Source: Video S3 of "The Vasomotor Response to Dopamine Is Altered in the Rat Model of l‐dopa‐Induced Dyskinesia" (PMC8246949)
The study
The authors use a rat model of Parkinson's disease treated with L-dopa to examine blood vessel growth and how small arteries respond to dopamine. In separate untreated young rats, they also image calcium in astrocytes beside the vessels.

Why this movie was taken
It is one example from the young-rat experiments. A striatal brain slice from a juvenile rat (21–28 days old) is filmed by two-photon microscopy while dopamine is perfused. Green is isolectin B4, which labels the outer layer of the vessel's basement membrane and is used to measure arteriole diameter. Red is Rhod-2, a calcium dye that is brighter when calcium is higher. White arrows mark astrocytes near the vessel. Single panel; frames about 3 s apart, printed clock 00:00 to 04:57 (min:s). Scale bar 50 µm. The dopamine dose (500 nM or 20 µM) and the moment it arrives are not given for this movie.

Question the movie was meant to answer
Do arteriole diameter and calcium in nearby astrocytes change with dopamine, and if so, in which direction and when?

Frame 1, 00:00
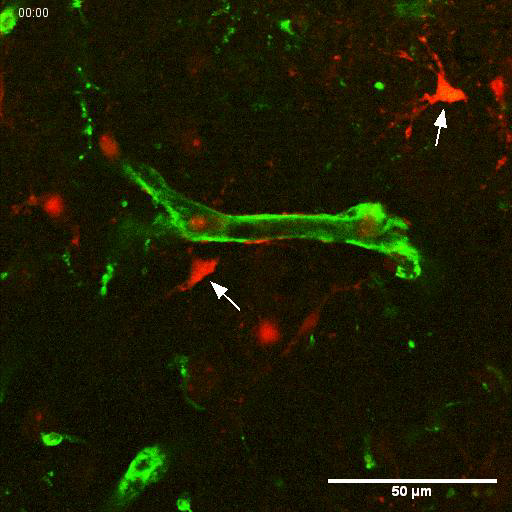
The system is a neurovascular unit in striatum: a small vessel, its contractile mural cells, and neighbouring astrocytes. Smooth muscle or pericytes set vessel calibre. Astrocytes contact the vessel through endfeet, and in other preparations a rise in their calcium can dilate it, for example through prostaglandin E2 (disputed) or EETs, or constrict it through 20-HETE, depending partly on existing tone [PMC4023041]. Dopamine could act through astrocytes or directly on mural cells, so the relative timing of calcium and diameter matters, though timing alone would not prove cause.

At the start, the vessel is open: isolectin B4 outlines two separate basement-membrane walls, on average about 6 µm apart between wall centres along the middle segment (7–8 µm to the outer edges), which is small for an arteriole. A slice has no blood flow or normal pressure, so its resting tone is uncertain. One marked astrocyte lies within about 10 µm of the wall; the other, with branching processes, is several times farther away. Thin Rhod-2 strips along the wall are probably endfeet, while the dimmer bodies within the vessel outline may be mural or endothelial cells. Both marked astrocytes are already bright, but brightness also reflects dye loading, so one frame cannot show whether their calcium is raised. This frame is the reference, presumably before dopamine acts.

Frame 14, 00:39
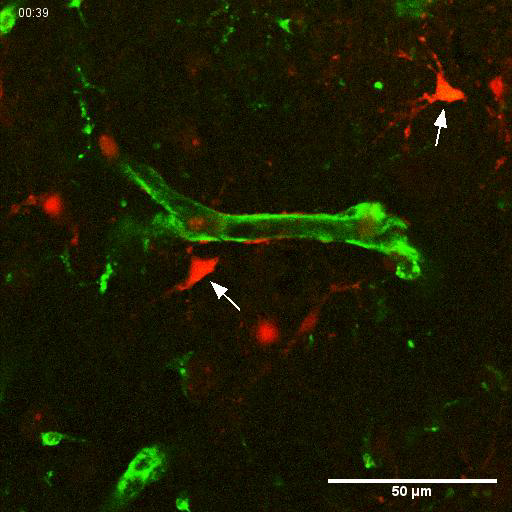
The nearer marked astrocyte is signalling, while the vessel it contacts holds still. Its calcium rises abruptly between 00:12 and 00:15, falls partway back by 00:24–00:27, then rises again to a higher level by 00:36–00:39. Rhod-2 in the cell body is then about a third above its starting level, with bright parts clipped, and roughly doubled at its dimmer edge and in the probable endfoot spot on the wall nearest to it. The process joining cell body to wall brightens with them, so the signal involves the whole cell-to-vessel contact. The vessel and neighbouring cells do not jump at these moments, which argues against focus as the cause.

An oval cell at the far end of the side branch, perhaps a pericyte or endothelial cell, also signals: its Rhod-2 dips, climbs about 70% to a peak near 00:27, and falls again. The farther marked astrocyte shows no transient; its fine processes already fade slightly.

The mural cells keep the vessel at its starting calibre, about 6 µm between isolectin B4 walls. Calcium has therefore changed before diameter, although dopamine's arrival is unknown and the rise could be spontaneous.

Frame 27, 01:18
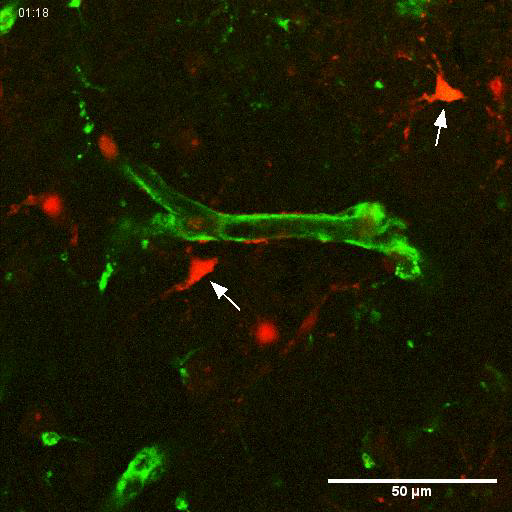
The nearer astrocyte keeps its calcium raised, and the vessel still does not respond. Rhod-2 at the edge of its cell body and in the probable endfoot spot by the branch stays near double its starting level until about 01:09, then the endfoot begins to decline. A rise lasting half a minute or more differs from a brief spontaneous flicker and could suit a bath-applied agonist; in hippocampal slices dopamine gives jagged astrocyte calcium rises followed by falls below baseline [PMC5299530]. The movie cannot confirm that dopamine caused this one.

The oval cell at the end of the side branch produces a second calcium peak at about 00:54, roughly 27 s after its first, so it is oscillating. The farther astrocyte's fine processes keep fading without any transient, and the cell within the vessel outline at the branch point has lost about half its signal; a slow focus shift probably contributes.

The mural cells hold the vessel at about 6 µm, within 0.1 µm of the start. Isolectin-labelled fragments below the vessel's open end change shape over tens of seconds. Isolectin B4 also binds rodent microglia, so these may be moving microglial processes.

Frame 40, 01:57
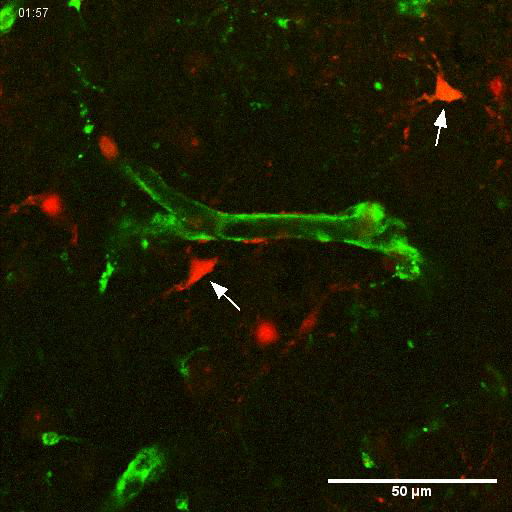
Calcium is changing in several cells around the vessel, and its calibre is just leaving baseline. The nearer astrocyte's cell body gives a smaller second rise near 01:36, while its probable endfoot spot falls back close to its starting brightness. The oval cell at the end of the side branch drops sharply to a trough at 01:42, then recovers by about 01:57. The elongated cell below the vessel brightens about 40% to a peak at 01:48 and partly falls again. These cells do not peak together, so they are not following one shared focus jump or one synchronous wave.

The mural cells had kept the middle segment at about 6 µm until roughly 01:40. The gain by 01:57 is only about 1%, too small to call a dilation from this interval alone.

The cell within the vessel outline at the branch point continues the smooth fade it has shown from the start. If it is a mural cell, falling calcium would favour relaxation, but a slow focus shift fits as well, because the farther astrocyte's processes also fade while an unmarked cell left of the branch brightens. Isolectin-labelled fragments keep changing shape, consistent with motile microglial processes.

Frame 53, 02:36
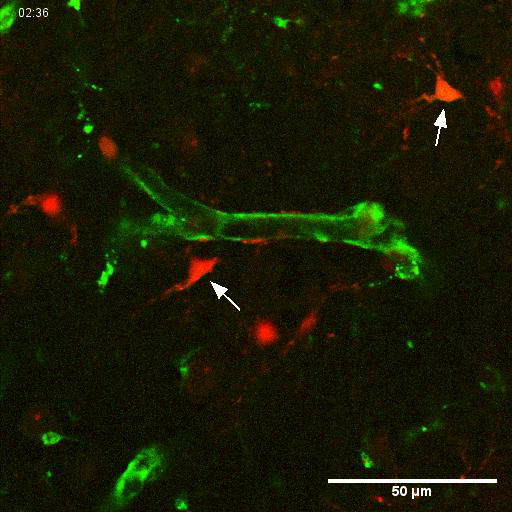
The vessel has begun to dilate slowly. The isolectin B4 walls of the middle segment now average about 6.3 µm apart, roughly 6% wider than the steady first 100 s, and the widening builds smoothly rather than in a jump. The mural cells are probably relaxing, although the slow focus shift through a rounded vessel could add to the change. Nothing constricts.

The nearer astrocyte's main calcium rise began well over a minute before this widening, an order compatible with an astrocyte-derived dilator but not proof of one. Its cell body gains slightly again from about 02:06, while the probable endfoot spot by the branch falls below its starting brightness, and the longer endfoot strip on the lower wall is also dimmer. The elongated cell below the vessel gives a second calcium peak near 02:15, some 27 s after its first. The oval cell at the end of the side branch stops oscillating clearly and declines gently. The farther astrocyte shows no transient.

The nearer astrocyte's outer process becomes more continuous, probably because it is coming into focus. Isolectin-labelled fragments around the vessel still change shape, probably microglial processes, suggesting that the tissue is alive.

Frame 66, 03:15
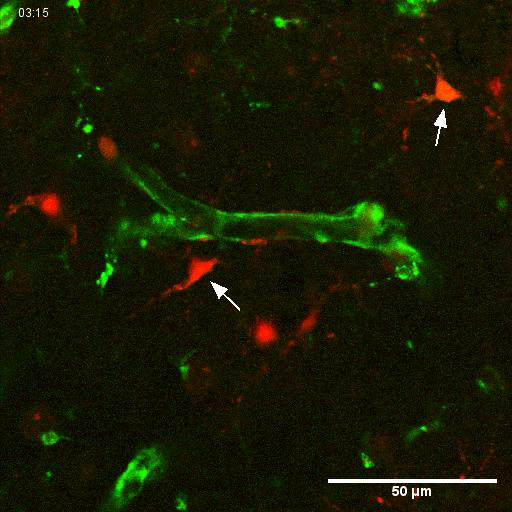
The vessel continues to widen. The isolectin B4 walls of the middle segment now average about 6.6 µm apart, some 10% above the early baseline, with no pinch or travelling constriction. The Rhod-2 strips lying along the two walls, probably endfeet, move apart as well, so an independent label reports the same outward movement. The probable reading is slow mural-cell relaxation. Both walls are fading, especially the lower one, so bleaching or focus still limits precision.

The nearer astrocyte's calcium declines only slowly, without a new transient; its cell body remains somewhat above its starting brightness. The probable endfoot strips fade rather than brighten, which gives no sign of fresh endfoot signalling during the dilation, though dye bleaching could lower them too. The farther astrocyte's clipped cell body stays bright, while its fine processes continue their smooth fade.

The elongated cell below the vessel holds its raised cell-body signal while its upper process dims, a mix that fits a small focus shift. Isolectin-labelled fragments below the branch keep shifting, consistent with microglial motility.

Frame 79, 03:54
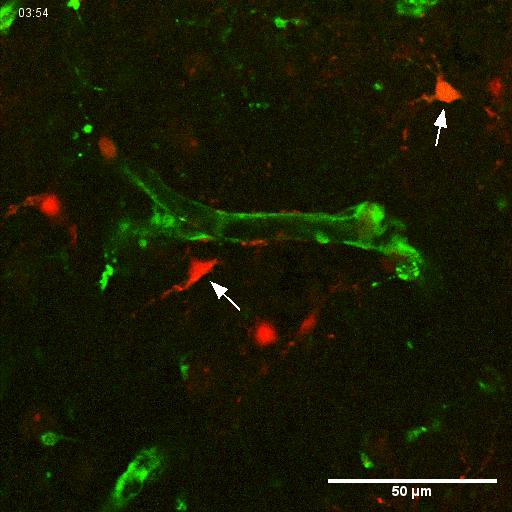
The vessel is now plainly wider than at the start. The isolectin B4 walls of the middle segment average about 7.0 µm apart, some 17% above the early baseline, and the narrow waist of this segment has opened along most of its length. The junction with the side branch does not widen, so the relaxation is local or the focus shift hides it there. The lower wall has moved outward in this interval, carrying its probable endfoot strip with it.

The mural cells are therefore probably relaxing while astrocyte calcium is falling, not rising. The nearer astrocyte's cell body loses a little signal and its probable endfoot strips dim further. Its outer process looks sharper, most likely from focus. The farther astrocyte's upper processes stay faint, and an unmarked cell beside it loses Rhod-2 signal.

Isolectin-labelled cells also remain active. The clump below the branch changes outline, and a small cell far below the vessel seems to lengthen a thin process by a few micrometres, consistent with microglial surveillance.

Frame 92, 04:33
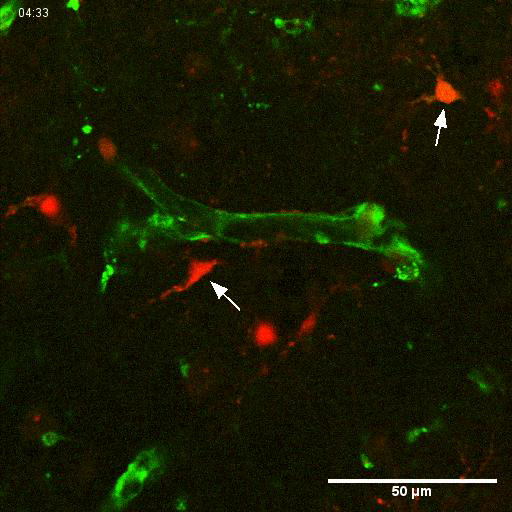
The vessel stays dilated, and the widening slows overall: the isolectin B4 walls of the middle segment average about 7.0–7.1 µm apart, some 18% above the early baseline, with sections near its centre still gaining slightly. The branch junction does not share this. Faint lower-wall label makes small differences between sections uncertain, but nothing suggests constriction returning.

Neither marked astrocyte produces a calcium transient. The nearer one's cell body has fallen back close to its starting brightness, and its probable endfoot strips are dimmer than before. The dilation therefore outlasts its calcium rise, as far as slow bleaching and focus drift allow that comparison.

Some isolectin-labelled cells away from the vessel remodel clearly. One above it goes from a compact body with a short tail to an open, loop-like outline about 10 µm across, and one to the right extends toward the vessel by a few micrometres. The small cell far below loses much of the thin process noted earlier. Extension in some cells and withdrawal in another suggest microglial surveillance, probably independent of dopamine, although focus drift may contribute.

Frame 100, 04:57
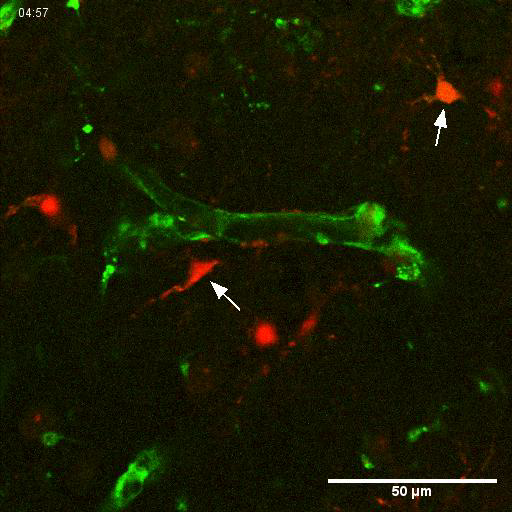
The neurovascular unit ends the movie with its vessel dilated. The isolectin B4 walls of the middle segment average about 7.2 µm apart, about 1.2 µm or 20% wider than during the first 100 s, and about 8 µm in the widest section. The probable endfoot strips on opposite walls have separated too, by nearly 2 µm, while cells elsewhere have moved much less. This favours real widening by mural-cell relaxation, with focus drift a possible contributor.

The astrocytes end without a new transient. The nearer one's cell body is back at about its starting Rhod-2 brightness and its probable endfoot strips are fainter than at the start.

Isolectin-labelled cells keep remodelling: the loop above the vessel breaks into spots, with a faint patch appearing on its vessel side, and the cell to the right becomes compact again. Such reversals fit microglial surveillance, though focus may contribute.

The visible order is calcium first, in the nearer astrocyte from 00:15, then dilation from about 01:40. Without dopamine's dose and arrival time, neither change can be assigned to dopamine, and the order does not show that the astrocyte caused the dilation.

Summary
Mural cells set the vessel's calibre, while astrocytes can influence them through endfeet contacting the wall. Over the 4 min 57 s, both parts of this unit changed, in sequence. The nearer marked astrocyte's calcium rose abruptly at 00:15, dipped by 00:27, and rose higher by 00:39, in its cell body, its process toward the wall and a probable endfoot. The cell body gained about a third (partly clipped), and its edge and the endfoot roughly doubled. The endfoot fell from about 01:10; the cell body returned to its starting brightness by about 04:33. The vessel held about 6 µm between isolectin B4 walls until roughly 01:40, then widened slowly to about 7.2 µm, some 20%, along the middle segment but not at the branch junction. The farther astrocyte showed no transient; its fine processes faded from the start. Isolectin-labelled cells, probably microglia, remodelled throughout, suggesting the tissue was alive.

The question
The movie shows a calcium rise in one of the two marked astrocytes and a later dilation, with no constriction: compare 00:12 with 00:39 for calcium, and 01:18 with 04:57 for calibre. The calcium rise led the dilation by about 85 s, and the dilation outlasted it. The Rhod-2 strips along opposite walls also separated, by nearly 2 µm, which supports real widening. Focus drift is present: cells fade or sharpen slowly from the first minute. It probably affects late brightness and may add to the width, but it was already under way while the calibre stayed flat, and the abrupt calcium steps were not shared by control cells. Astrocyte calcium can drive dilation or constriction in other preparations [PMC4023041], and dopamine can both raise and lower astrocyte calcium in hippocampal slices [PMC5299530]. Without the dose and arrival time, I cannot assign either change to dopamine, exclude a spontaneous event, or say that the astrocyte caused the dilation. The farther astrocyte's clipped cell body could hide a modest rise.

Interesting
1. An oval cell at the end of the side branch oscillates: Rhod-2 peaks near 00:27 and 00:54 and dips sharply at 01:42, about when dilation begins, then calms after 02:00. The elongated cell below the vessel peaks at about 01:48 and 02:15. I am confident of the oscillations, not of the cell types. If the oval cell is a pericyte, a change in its calcium could accompany relaxation. Test with a mural-cell calcium reporter and a dopamine-free control.

2. The cell within the vessel outline at the branch point loses most of its Rhod-2 signal in a smooth fade from 00:00 to 02:36. If mural, falling calcium could accompany relaxation, but the junction beside it does not widen and focus or bleaching could explain the fade. Confidence is low. Test with a reference dye and volume imaging.

3. Isolectin-labelled cells away from the vessel change outline within tens of seconds; one above it opens into a loop at 04:33, then breaks up by 04:57. A spot on the lower wall also becomes a rounded bulge by 03:54. These could be microglial surveillance, perivascular macrophages or a reaction to slicing. I am fairly confident of the shape changes, less of the identity. Test with a microglial reporter, z-stacks and dopamine-free controls.

